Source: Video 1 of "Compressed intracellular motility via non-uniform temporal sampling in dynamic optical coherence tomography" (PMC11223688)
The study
The authors use optical coherence tomography (OCT) to measure fluctuations of backscattered light from spheroids of human mammary epithelial cells (MCF10DCIS.com) grown in 3D collagen I:Matrigel, and test whether fewer time samples are enough for the measurement.

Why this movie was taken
It shows the OCT recordings behind the example analysis of three conditions, stacked vertically. (a) Fixed: culture fixed in 10% formalin. (b) Treated: blebbistatin, a myosin II inhibitor, for 6 days (dose not stated for this example). (c) Control: untreated, 2-day time point. Each panel is a cross-section, with depth presumably running downward. There is no fluorescent label; colour presumably shows OCT signal magnitude, brighter meaning more backscattered light. The grainy texture is speckle. Resolution is about 10 µm laterally and 3 µm in depth. Images were acquired at 0.89 per second (about 1.12 s apart); playback is stated as 20 times real time. No clock is printed. Scale bar 100 µm.

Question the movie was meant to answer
How does the OCT signal within the spheroids behave over time in each of the three conditions?

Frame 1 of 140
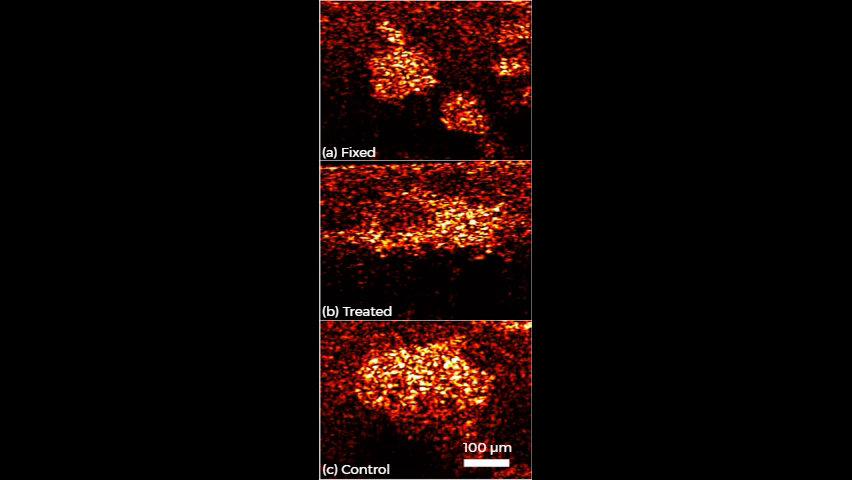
Each spheroid is a packed cluster of MCF10DCIS.com cells, a model of ductal carcinoma in situ, held in a collagen I:Matrigel scaffold. Organelles, nuclei and membranes scatter light more strongly than the surrounding gel, so the clusters stand out without a label. Scatterers closer together than the resolution interfere, so a single speckle grain is neither a cell nor an organelle. In living cells, ATP-driven processes such as vesicle and mitochondrial transport and actomyosin contraction shift these scatterers by fractions of a wavelength, enough to rewrite the speckle. Blebbistatin blocks myosin II's ATPase cycle and so should reduce the actomyosin share but spare microtubule transport. Formalin crosslinks proteins and ends metabolism, leaving mostly instrument noise and passive motion as a baseline.

At this moment only structure can be read. The fixed culture holds compact, rounded spheroids roughly 100–150 µm across, and the control a much larger oval one about 300 µm wide. The treated cells form a dense mass that continues into a lateral sheet and a thinner upper arm, partly enclosing a gel-dim space roughly 110 µm wide. That space could be gel or a lumen; acini of these cells can hollow out in similar gels (PMC3495770). Lost contractility, six days of growth or the plane of section could each explain the shape. Brightness does not report viability: the fixed spheroids scatter strongly too. Motility will show only as change between frames.

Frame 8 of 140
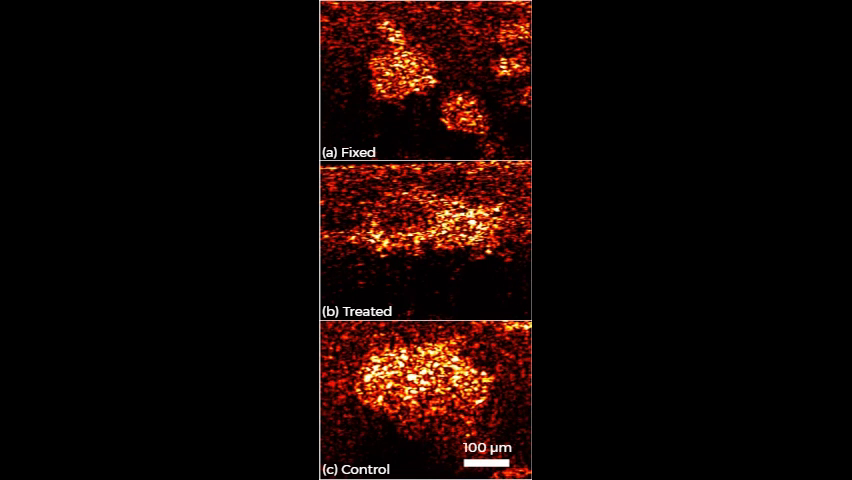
Over about 6 s the living control cells keep moving their contents while the spheroid itself stays put. Its outline holds, but many bright grains inside fade, merge or reappear elsewhere, and the speckle pattern's correlation with its start falls to about 0.6. Cells migrating or dividing would be too slow to do this, and drift of the whole spheroid should carry the pattern along together. Scatterers shifting relative to one another inside the cells fit better, probably organelles carried by motors or jostled by actomyosin, plus some thermal motion.

The formalin-fixed spheroids keep most of their grain pattern (correlation above 0.9), as expected if crosslinking has immobilised their contents; the small changes that remain set the non-metabolic floor. The blebbistatin-treated mass lies between the two, at about 0.7, with its brightest grain unmoved. Some motion therefore probably continues without full myosin II activity. The treated cells change less than the control here, but treatment is confounded with culture age.

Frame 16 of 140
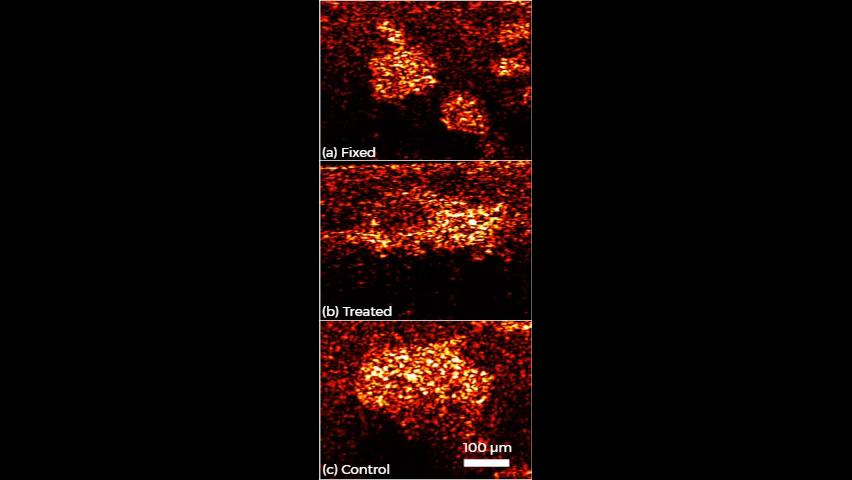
The control cells rearrange their contents gradually, over seconds, rather than in bursts. Over roughly 7 s, many grains inside the spheroid change shape, split or fade, yet from one image to the next much of the pattern can still be followed. With near-infrared light, relative shifts of a few hundred nanometres along the beam are enough to do this. Motor-driven runs in other cells reach about 1 µm/s, so many scatterers here are probably making short, interrupted moves in crowded cytoplasm, with faster ones missed between images.

Motion also looks uneven. A bright central grain and another at the lower flank persist while their neighbours turn over, perhaps because a strong, slow scatterer dominates there, though speckle chance could do the same.

The fixed spheroids keep nearly the same pattern, strengthening the case that the control's turnover is not instrument noise. The blebbistatin-treated mass again changes among persistent bright grains, and less than the control does, so some intracellular motion probably survives.

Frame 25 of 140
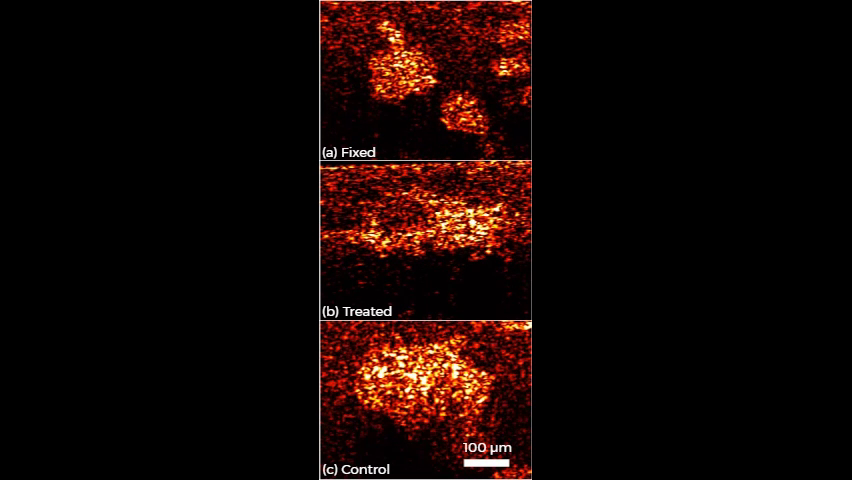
The living control cells keep reshuffling their contents at about the same pace, with no sign of slowing or of a coordinated burst. Over roughly 7 s much of the spheroid's grain pattern is rewritten, its correlation again falling to about 0.6, while its outline stays put. Sustained turnover like this suits a steady sum of many independent organelle movements, rather than one contraction sweeping the whole spheroid.

The bright central and lower-flank grains are still in place, although a new bright patch has joined the central one. Outlasting their neighbours this long makes pure speckle chance less likely and favours locally strong or slow scatterers, whose identity this movie cannot give. The flickering haze beneath the spheroid may partly be light scattered several times by moving cells above, so it need not mark motile cells there.

The fixed spheroids still hold nearly the same pattern. The blebbistatin-treated mass again rewrites many grains around a persistent bright one, consistent with motion that does not need full myosin II activity.

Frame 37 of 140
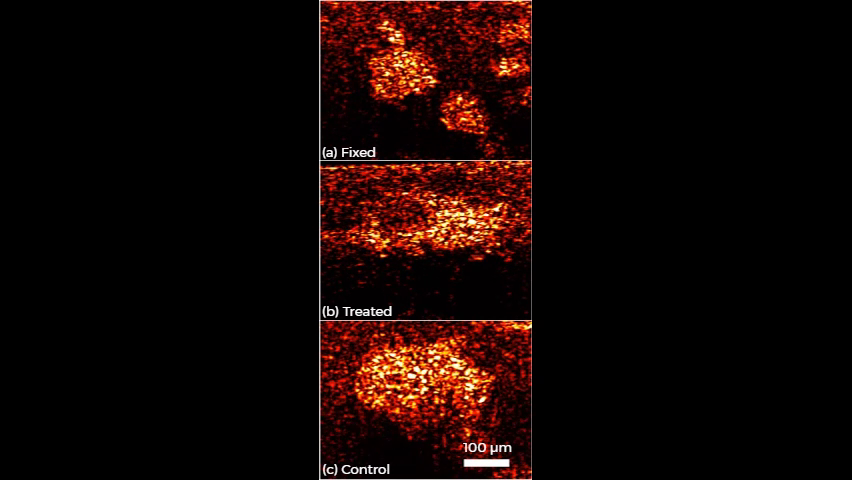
The living control cells keep rearranging their contents without changing the spheroid's overall form, and the two bright landmarks inside it now part ways. Over about 10 s the central patch is repeatedly redrawn, shrinking, regrowing and finally breaking into several separate grains, whereas the lower-flank grain stays recognisable throughout. I earlier treated both as lasting scatterers; the central patch now looks more like changing interference among many moving organelles, in a region that stays strongly scattering. The flank grain, held for roughly 30 s, still fits a strong or tethered scatterer, perhaps at the cell–matrix border, though this movie cannot identify it.

The fixed spheroids retain nearly their whole pattern, so crosslinked contents remain the stable reference. The blebbistatin-treated mass keeps its shape while many internal grains turn over, and its dominant grain stays in place and bright. This again suggests motion persisting alongside myosin II inhibition, probably microtubule transport plus passive diffusion, which the movie cannot separate, together with at least one slow or strong scatterer like the control's.

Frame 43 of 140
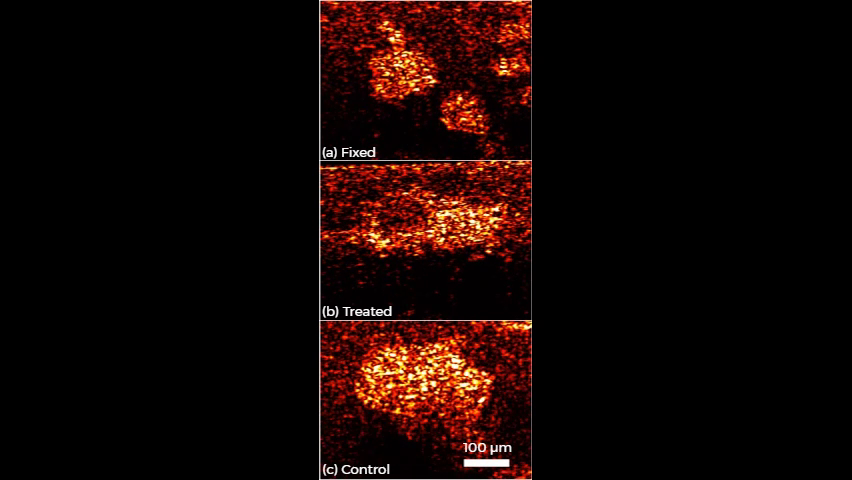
The control cells keep moving their contents at a similar pace, and neighbouring regions of the spheroid are clearly out of step. Over about 4–5 s, a bright cluster near the flank breaks up and reforms as differently shaped grains, and the central patch splits and regroups. The strong flank grain, only about 40 µm from that cluster, stays in place and has now lasted about 34 s. Whole-spheroid drift would not spare one spot this way, so scatterer mobility probably varies locally, as it might between free cytoplasm and a tethered or dense structure. One dominant scatterer could also mask motion around it.

The fixed spheroids keep their layout with modest brightness changes, so crosslinking still sets a low floor. The blebbistatin-treated cells redraw grains within the dense mass, while a bright patch in the lateral sheet persists but changes in detail. Their intracellular motion evidently continues, again with less change of pattern than in the control, though its source remains unresolved.

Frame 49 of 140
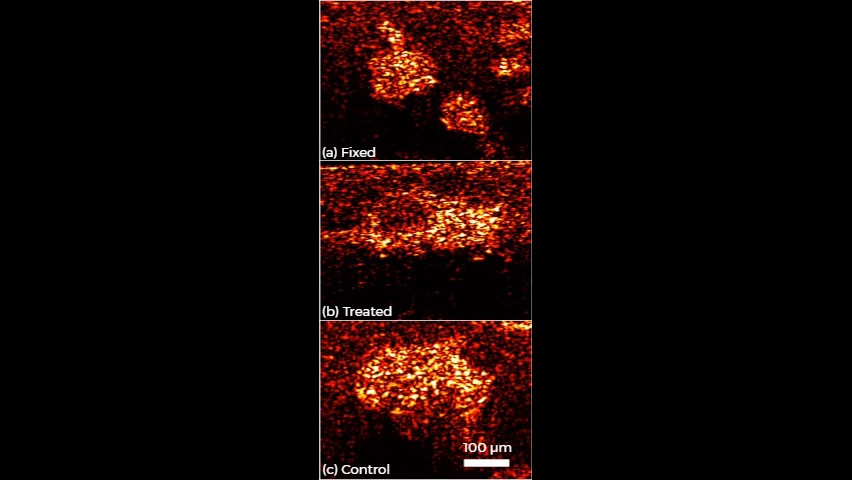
The control cells can reorganise local scattering within about a second. A bright central patch assembles in one OCT image and is gone in the next, leaving smaller grains. Over the 4–5 s interval the upper-flank cluster also shrinks, while the spheroid's outline holds. Such abrupt loss fits sub-wavelength relative shifts of many organelles better than one large structure arriving and leaving. It also tempers my "gradual" description: some regions decorrelate almost as fast as they are sampled.

The lower-flank grain is still present but thinner and dimmer, so even this comparatively stable scatterer, or its surroundings, is probably moving. The fixed spheroids largely retain their pattern. The blebbistatin-treated mass redraws its grains and its lateral-sheet patch weakens, consistent with residual motion, not necessarily loss of material.

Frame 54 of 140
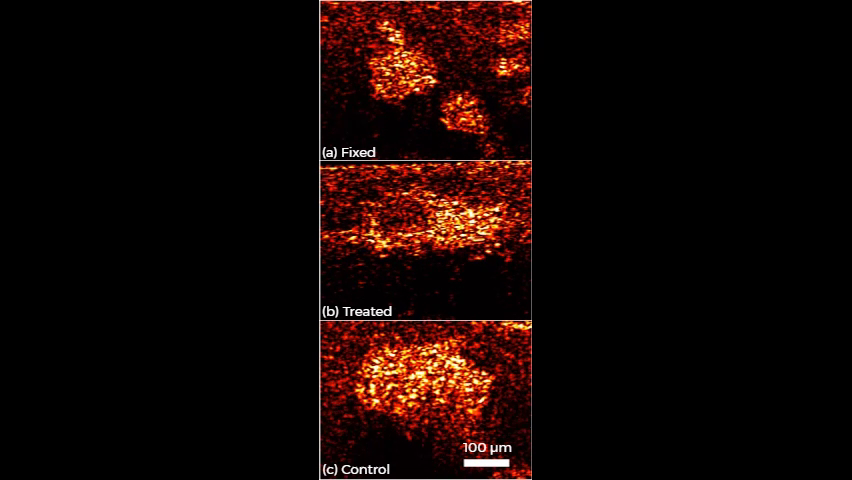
The control cells keep reorganising their contents on a timescale of one to a few seconds, and different regions persist for different times. Over roughly 4–5 s, a bright patch near one end of the spheroid builds up, lasts two or three OCT images and then breaks into smaller grains. The central patch regroups, splits and regroups again in a new shape. These changes are not synchronised, which again suits many independent organelle displacements better than a contraction pulling on the whole cluster.

The lower-flank grain is still there and briefly brightens again, so its earlier dimming was probably a fluctuation rather than the start of its loss.

The fixed spheroids keep their grain pattern almost unchanged, so little of the control's turnover can be instrumental. The blebbistatin-treated cells redraw grains within a stable mass and sheet, and even their long-lasting bright grain is now somewhat dimmer though still in place. Motion continues, with its source still unresolved.

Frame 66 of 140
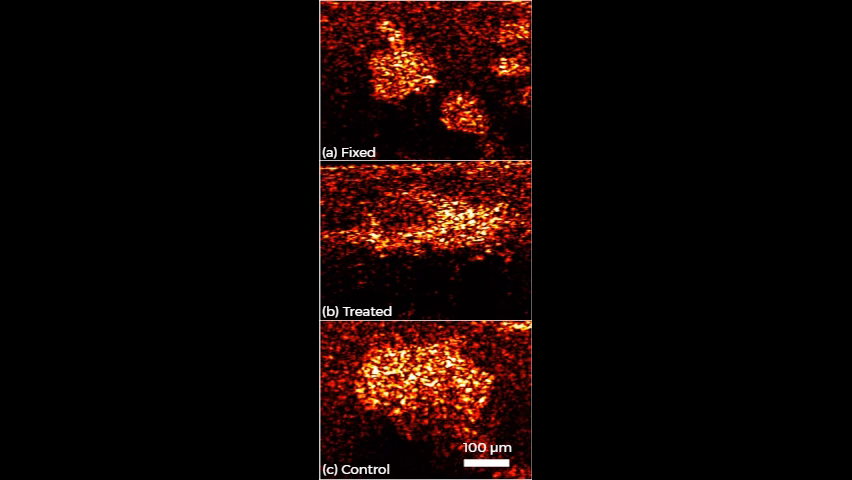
The control cells keep reshuffling their contents in a fluctuating steady state: scattering is redistributed within the spheroid, but its outline and overall brightness hold. This fits organelles changing relative position rather than cells gaining or losing scattering material. Over roughly 9 s, a bright central patch forms, lasts a second or two and breaks up. A cluster near one end then brightens and stays recognisable for several seconds while its grains change shape. The order looks like chance rather than a travelling wave, since the tissue between shows no progressive front.

The lower-flank grain remains throughout. It has now lasted about 50 s, many times longer than most neighbours, which strengthens the case for a slow or tethered strong scatterer there.

The fixed spheroids retain their grain layout, as crosslinked contents should. The blebbistatin-treated cells redraw grains in the dense mass and lateral sheet without changing overall form, so intracellular motion persists, whether motor-driven, diffusive or both.

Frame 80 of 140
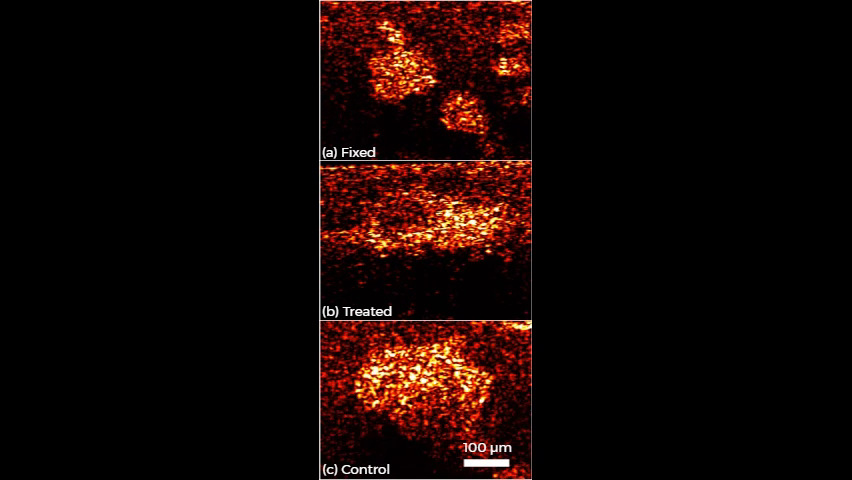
The control cells move their contents on at least two timescales: fine positions change within seconds, while the regions that scatter strongly last much longer. Over roughly 11 s the central patch breaks into small grains, regroups into a broad bright band, disperses and regroups differently. The cluster near one end also changes shape repeatedly, yet that region keeps returning to high brightness. A lasting local abundance of organelles or dense material could explain this, with small relative movements continually rewriting the interference, though chance brightening is not excluded. A mix of fast and slow fluctuations would be best captured by both short and long sampling delays.

The lower-flank grain dims a little midway but is as bright at the end as at the start, and it never leaves its position. Its lasting stability is therefore further supported.

The fixed spheroids keep most of their pattern. The blebbistatin-treated cells still redraw grains within an unchanged mass and sheet, so intracellular motion probably continues, with its source unresolved.

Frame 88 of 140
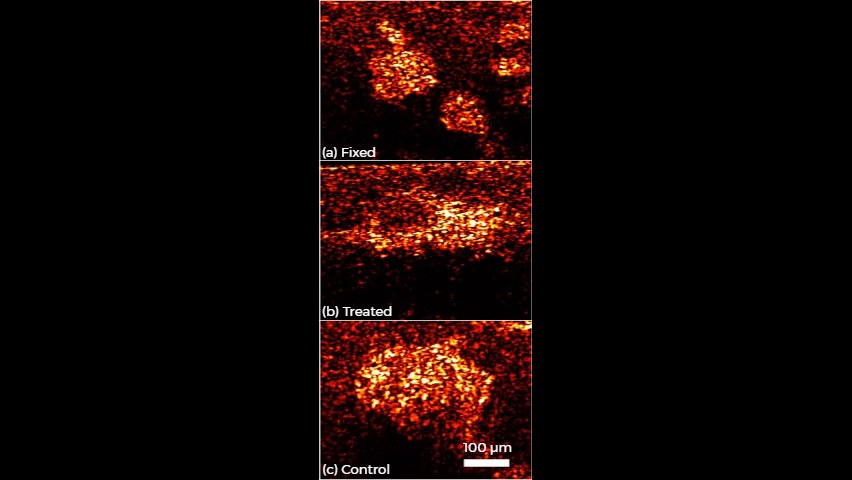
The control cells rewrite the scattering at one end of the spheroid and then partly restore it, a reversal that argues against material simply moving in or out. Over roughly 7 s, the cluster there condenses into a compact bright spot, loosens, condenses again at nearly the same place and finally splits into several grains. Organelles jostling by sub-wavelength distances around a lasting strong-scattering region would do this, as their echoes move in and out of phase. Small dark gaps that come and go are best read as destructive interference. However, a dark patch about 20 µm wide between this cluster and the centre stays dim throughout, so it may be a real weak scatterer such as a nucleus, vacuole or small lumen, which OCT alone cannot tell apart.

The lower-flank grain stays recognisable throughout, dipping and then recovering. The haze under that flank begins to brighten.

The fixed spheroids keep their main pattern. The blebbistatin-treated mass gains a brighter patch at its upper edge while grains elsewhere change, so residual motion probably continues; this does not show cells moving there.

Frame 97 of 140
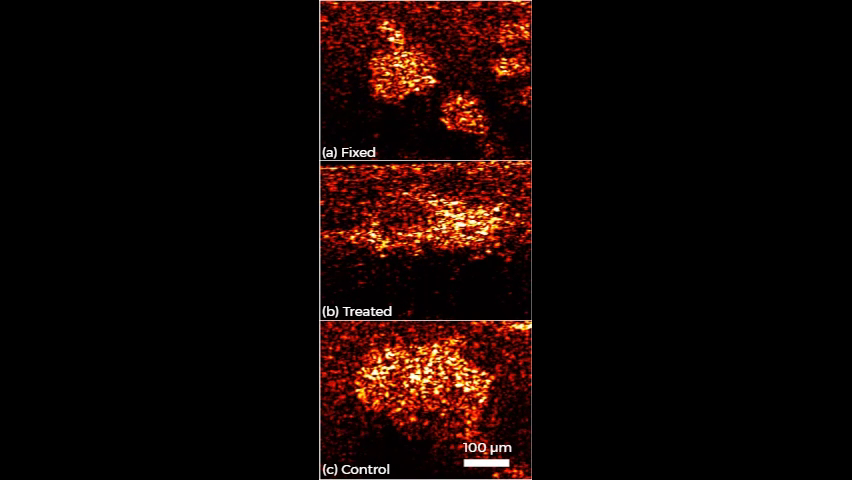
The control cells briefly bring the echoes from another region into phase, this time just inside the flank carrying the long-lived grain. Over roughly 6–7 s, a bright patch appears there, stretches into an oblique streak and breaks into smaller grains. This need not be an organelle cluster growing and moving: small relative displacements among existing scatterers can shift and lengthen an interference maximum. The haze column beneath the same flank meanwhile rises to its brightest so far, peaking a few seconds after the patch, as some multiply scattered light from the cells above would allow. Elsewhere the central patch gathers and then fragments, and the cluster at the opposite end thins, so the regions still fluctuate on their own schedules. The lower-flank grain stays put only about 65 µm from the new patch, arguing against bulk movement of that flank.

The fixed spheroids again keep most of their pattern. In the blebbistatin-treated mass, the bright patch at the upper edge fades as bright grains form deeper within. That makes it a transient redistribution of signal rather than lasting growth or cell migration, and suggests some organelle movement or diffusion continues.

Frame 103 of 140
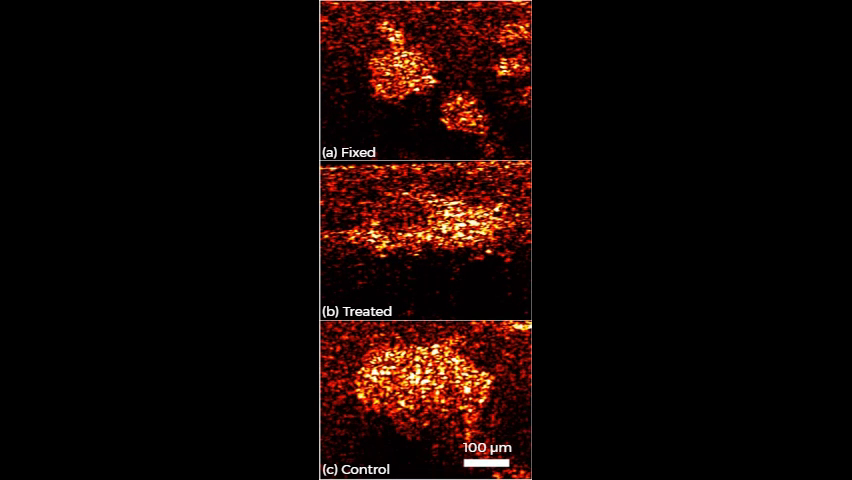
The control cells keep their contents moving on a one-to-few-second timescale, while a few spots near the spheroid's border hold longer than the interior. Over roughly 4–5 s, the central patch broadens, splits, gathers into a compact bright spot and splits again, and the oblique streak inside the flank peaks early and then breaks up. Meanwhile the long-lived flank grain stays in place, though dimmer at the end, while a neighbour brightens. Grains at the upper edge and on the underside also remain recognisable.

Slower outer scatterers could reflect anchorage to the matrix or dense cortical structures, but this is a guess: the interval is short, and many other edge grains do turn over.

The fixed spheroids again keep most of their pattern. The blebbistatin-treated cells redraw grains within an unchanged mass and sheet, so their residual motion continues without evidence about its source.

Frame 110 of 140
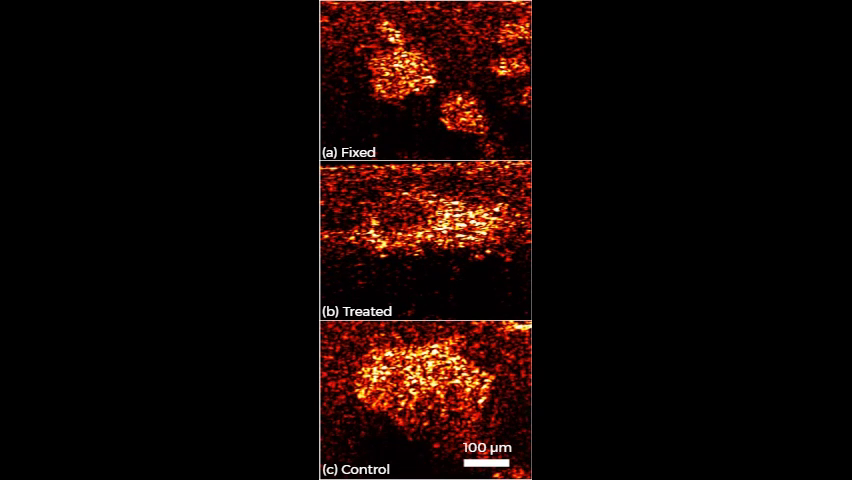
The control cells keep rewriting the spheroid's interior, while a few spots at its border again hold. Over roughly 5–6 s, the central patch splits, regroups into an upright grain and disperses into finer ones. The long-lived flank grain stays in place with little change in brightness, whereas the neighbour that had brightened beside it lasts only a few OCT images and vanishes. So the flank as a whole is not immobile; slow or tethered scatterers probably sit among mobile ones.

The upper-edge grain also persists, modestly strengthening the idea of slower outer scatterers, but the underside grain I grouped with them weakens after about 35–40 s of strong signal. Border position alone is therefore not enough to keep a scatterer fixed, and even slow sites change on a scale of tens of seconds.

The fixed spheroids keep most of their layout, though some grains dim, so small changes in the control need not be metabolic. The blebbistatin-treated cells redraw grains in the dense mass and brighten a patch in the lateral sheet without changing form, consistent with continuing residual motion.

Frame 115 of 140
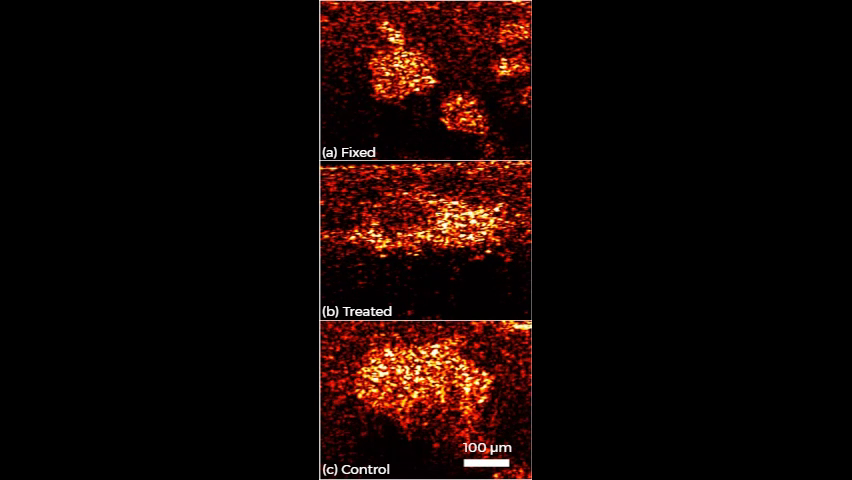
The control cells keep shifting their contents, and a change in the flank is again followed by brightening in the haze below it. Within about a second a bright patch forms inside the flank, next to the long-lived grain. It holds for two or three OCT images, then loosens, while the haze column beneath recovers from a dip to an ordinary level and stays there. Light scattered several times within the flank would return late and appear deeper, so this loosely fits my earlier reading of the haze, but the rise is modest. Multiple scattering beneath moving scatterers is a known effect in OCT of blood vessels (PMC7254351). Motile cells or debris there are not excluded.

Over the same 4–5 s, the central patch breaks up, gathers into a coarse cluster and disperses again. The cluster at the far end brightens and stays recognisable, as do the upper-edge grain and the fluctuating flank grain, so fast and slow scatterers still coexist.

The fixed spheroids largely keep their pattern. The blebbistatin-treated cells redraw grains in the dense mass, and their lateral-sheet patch changes in detail at about the same brightness, so residual motion continues.

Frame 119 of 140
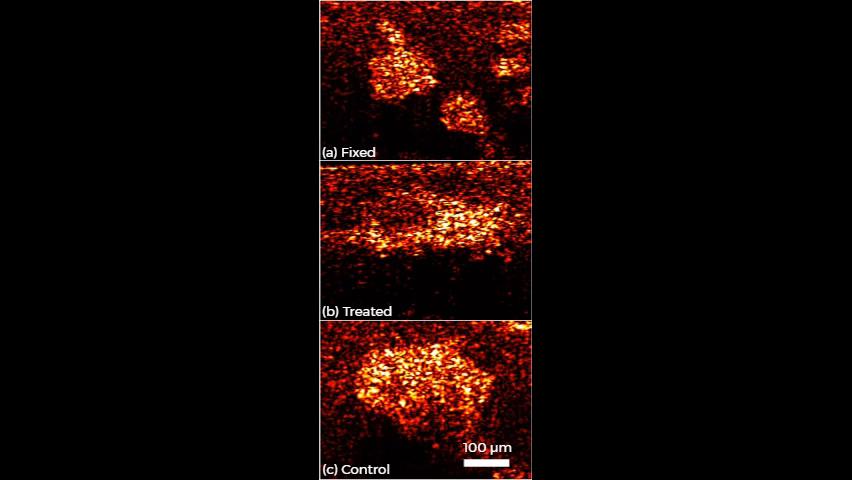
The control cells redraw local patches of their interior within one OCT image, while two spots at the spheroid's upper edge hold. Over about 3–4 s, the far-end cluster stretches into flat streaks and fragments, and the central grains gather into a compact cluster that is gone an image later. The upper-edge persistence may reflect slow, anchored scatterers, as I suggested. It could also be partly optical: light reaching deeper cells first crosses moving cells above, which can add fluctuation. The long-lived flank grain lies deeper and now dims to its faintest so far, yet keeps its position, so depth cannot be the whole explanation.

The haze below the flank weakens along with that grain. The fixed spheroids keep their layout, with no common change of grain texture that would point to an instrument effect. The blebbistatin-treated mass redraws its grains within an unchanged form, consistent with residual motion.

